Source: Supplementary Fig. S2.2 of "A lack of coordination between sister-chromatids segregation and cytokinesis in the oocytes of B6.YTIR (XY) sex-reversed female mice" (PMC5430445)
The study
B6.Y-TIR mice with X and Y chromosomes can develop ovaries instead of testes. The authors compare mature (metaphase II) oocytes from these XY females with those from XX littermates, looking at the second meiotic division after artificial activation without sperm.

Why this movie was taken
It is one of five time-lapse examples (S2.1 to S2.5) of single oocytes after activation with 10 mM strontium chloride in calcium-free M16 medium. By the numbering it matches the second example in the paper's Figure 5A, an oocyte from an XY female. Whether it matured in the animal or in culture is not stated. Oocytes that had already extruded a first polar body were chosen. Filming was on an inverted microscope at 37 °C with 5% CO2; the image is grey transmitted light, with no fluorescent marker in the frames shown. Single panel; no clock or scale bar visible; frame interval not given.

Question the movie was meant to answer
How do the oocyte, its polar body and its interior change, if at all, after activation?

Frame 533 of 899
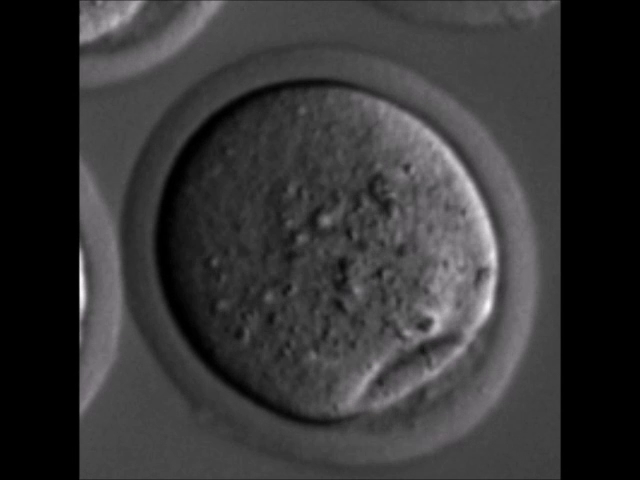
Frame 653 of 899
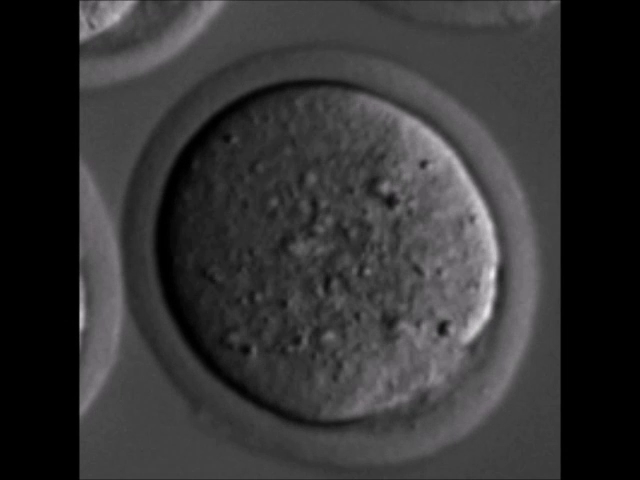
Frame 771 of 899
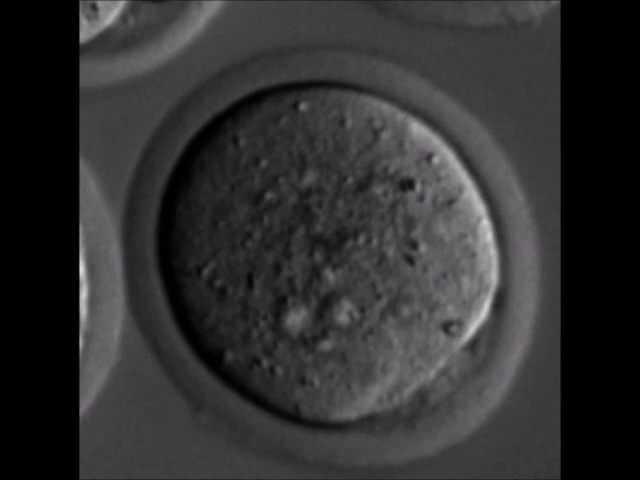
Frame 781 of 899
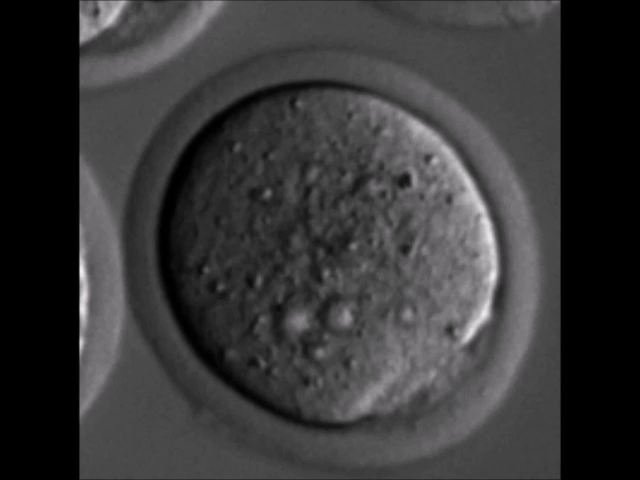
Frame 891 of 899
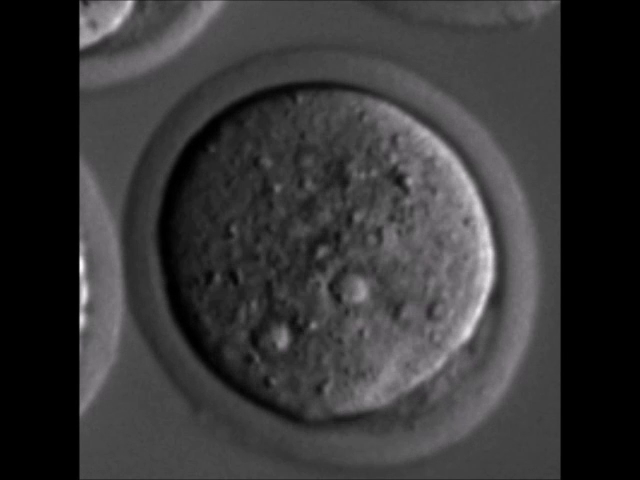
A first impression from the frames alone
A landmark next to the lens barely moves when the lens vanishes, so a roll is less secure as the explanation. Frames: a compact dark inclusion sits beside the shoulder end of the lens from at least 533 to 738. Between 611 and 636 the lens, its crease and its inner boundary vanish, yet this inclusion moves by only about one per cent of the egg's diameter and stays in focus, while central inclusions are reshuffled. The band that returns at 662-738 lacks the sharp dark crease of the earlier lens. Inference: a roll large enough to hide the lens should usually shift or defocus a neighbour, unless it lies near the rotation axis. Flattening, or partial reopening of the boundary into the egg, therefore deserves more weight than the notes gave it. The later band could be a granule-poor cortical zone left behind, not the same separate body. Established: incompletely sealed polar bodies can be reabsorbed.

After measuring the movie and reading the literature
A dent in the egg seems to smooth out
In one mouse egg, a lens-shaped feature fades and faintly comes back while a dark speck beside it stays put; it is more likely a shallow dent left by the first polar body than a second polar body that rolled away or was swallowed, but a single focal plane cannot prove this.

What cannot be tested here comes first. There is no z-stack or membrane label, so whether the lens is a dent or a separate body is an inference. A three-dimensional rotation fit was not possible with the landmarks available. The disappearance occurs in 1 of 5 eggs examined, this one; the similar lens in the XX egg of S2.1 persists.

The observation is confirmed. The movie has only 98 distinct pictures, so the loss takes two steps. The dark speck moves 3.7-4.2 pixels, 1.1-1.3% of the egg's diameter, and stays sharp, although an uncertain drift of up to 2.5 pixels is uncorrected. The crease falls from 63 to 13 grey levels over f617-635, is absent at f643-653 and returns at 24-31. The extra reshuffling is modest and not confined to the centre.

The reader's interpretation is partly supported. A roll is made less likely, mainly because the speck stays in focus; a tilt would move it in depth more than sideways. But the in-plane fit explains little of the landmark motion, so a small roll stays possible. Focus drift also stays possible: zona sharpness dips at both losses, and one zona measure correlates with crease depth, although not step by step.

The suggestion that a polar body reopened is less likely than a dent. By eye, the outer line traces back to the boundary with the first polar body. At the loss, the crease closes on it through 18, 12 and 6 pixels, and later comes and goes again. In 2 of 5 eggs, this one and S2.1, a lens lies at the first polar body's site, and in S2.1 what we take to be the second polar body lies beside it. Against a simple filling-in, the lens width had risen and fallen several times before, and the crease appeared abruptly as the first polar body faded.

The authors scored this egg as extruding no second polar body and forming two pronuclei, and Fig. 5A shows the lens and then a rounder egg. No passage read discusses the lens.

I hold the dent reading at about 65%, for this egg only. Its cause is untested. What is left as new is small: a time course for one feature already visible in the paper's own figure.

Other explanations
Focus drift, about 12%. For: all-round zona sharpness dips at f635 (0.48, from 0.57 at f617) and f763 (0.51); lower-left zona sharpness tracks crease depth in level for f607-891 (rank correlation 0.48, P=0.01; f635-891: 0.43, P=0.02); neighbour sharpness correlates the opposite way over f497-891 (-0.58). Against: no step-to-step link (-0.08 to 0.25, P at least 0.16, f497 onward) and unchanged inclusion contrast. The all-round zona ring includes the lens side, so its dips may be partly the lens itself. Not excluded.
Roll of the egg, about 8%. For: cytoplasm moves more at this step; B, C2 and the centre speck move 7-10 px. Against: in-plane fit to four landmarks gives 0.6 degrees, but residual 3.9 px of 5.0 px raw, so a rigid in-plane motion explains little and does not test tilt. The focus argument (a roll hiding a dent as deep as half its chord would need about 27 degrees and shift the inclusion about 0.36 R in depth) is inference from an assumed dent depth.
Second polar body reopened and reabsorbed, about 7%. For: two pronuclei follow. Against: return of the crease, origin of the outer line, authors' scoring.
Separate second polar body that only flattened, about 5%. Same objections.
Other, including a granule-poor zone left by fusion, about 3%; granule content was judged by eye only.

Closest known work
Nearest: PMC5430445 (source; passages and figures opened). Same egg, scored without a second polar body; Fig. 5A shows lens then rounder egg. Left as new: only the measured time course of the crease and the stable speck, in one egg.
PMC8448345 (passages opened): cites that one of two actin-rich protrusions retracts late in meiosis II. Same: a transient surface shape lost without fusion. Differs: protrusion, not dent.
PMC3179692 (passages opened): cap protrusion and membrane invagination in second-polar-body extrusion; spindle-driven.
PMC3391287 (opened): no match for polar body.
PMC3690527, PMC7864974: search openings only.
No paper opened reports a first-polar-body imprint relaxing, and no title or opening seen in the searches matched polar body reabsorption in this setting.

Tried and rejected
Centre-versus-edge patch matching: no clear difference. Rigid fit: four landmarks, in-plane only; tracks D, E and F too faint or lost. First-polar-body remnant patch: -5 then +7 px, not used because it includes the outline, but it counts against a static surround if real. Neighbour drift (up to about 2.5 px in x) disagrees with the zona (mostly under 1 px), so displacements are uncorrected and the 3.7 px inclusion shift carries an error of that order. Crease positions at f643/653 (-28) are the search-window edge, meaning no crease. Several S2.1 crease positions (-15) are also at the window edge, so its outward drift is reliable only from about f551 (-11 to -6).

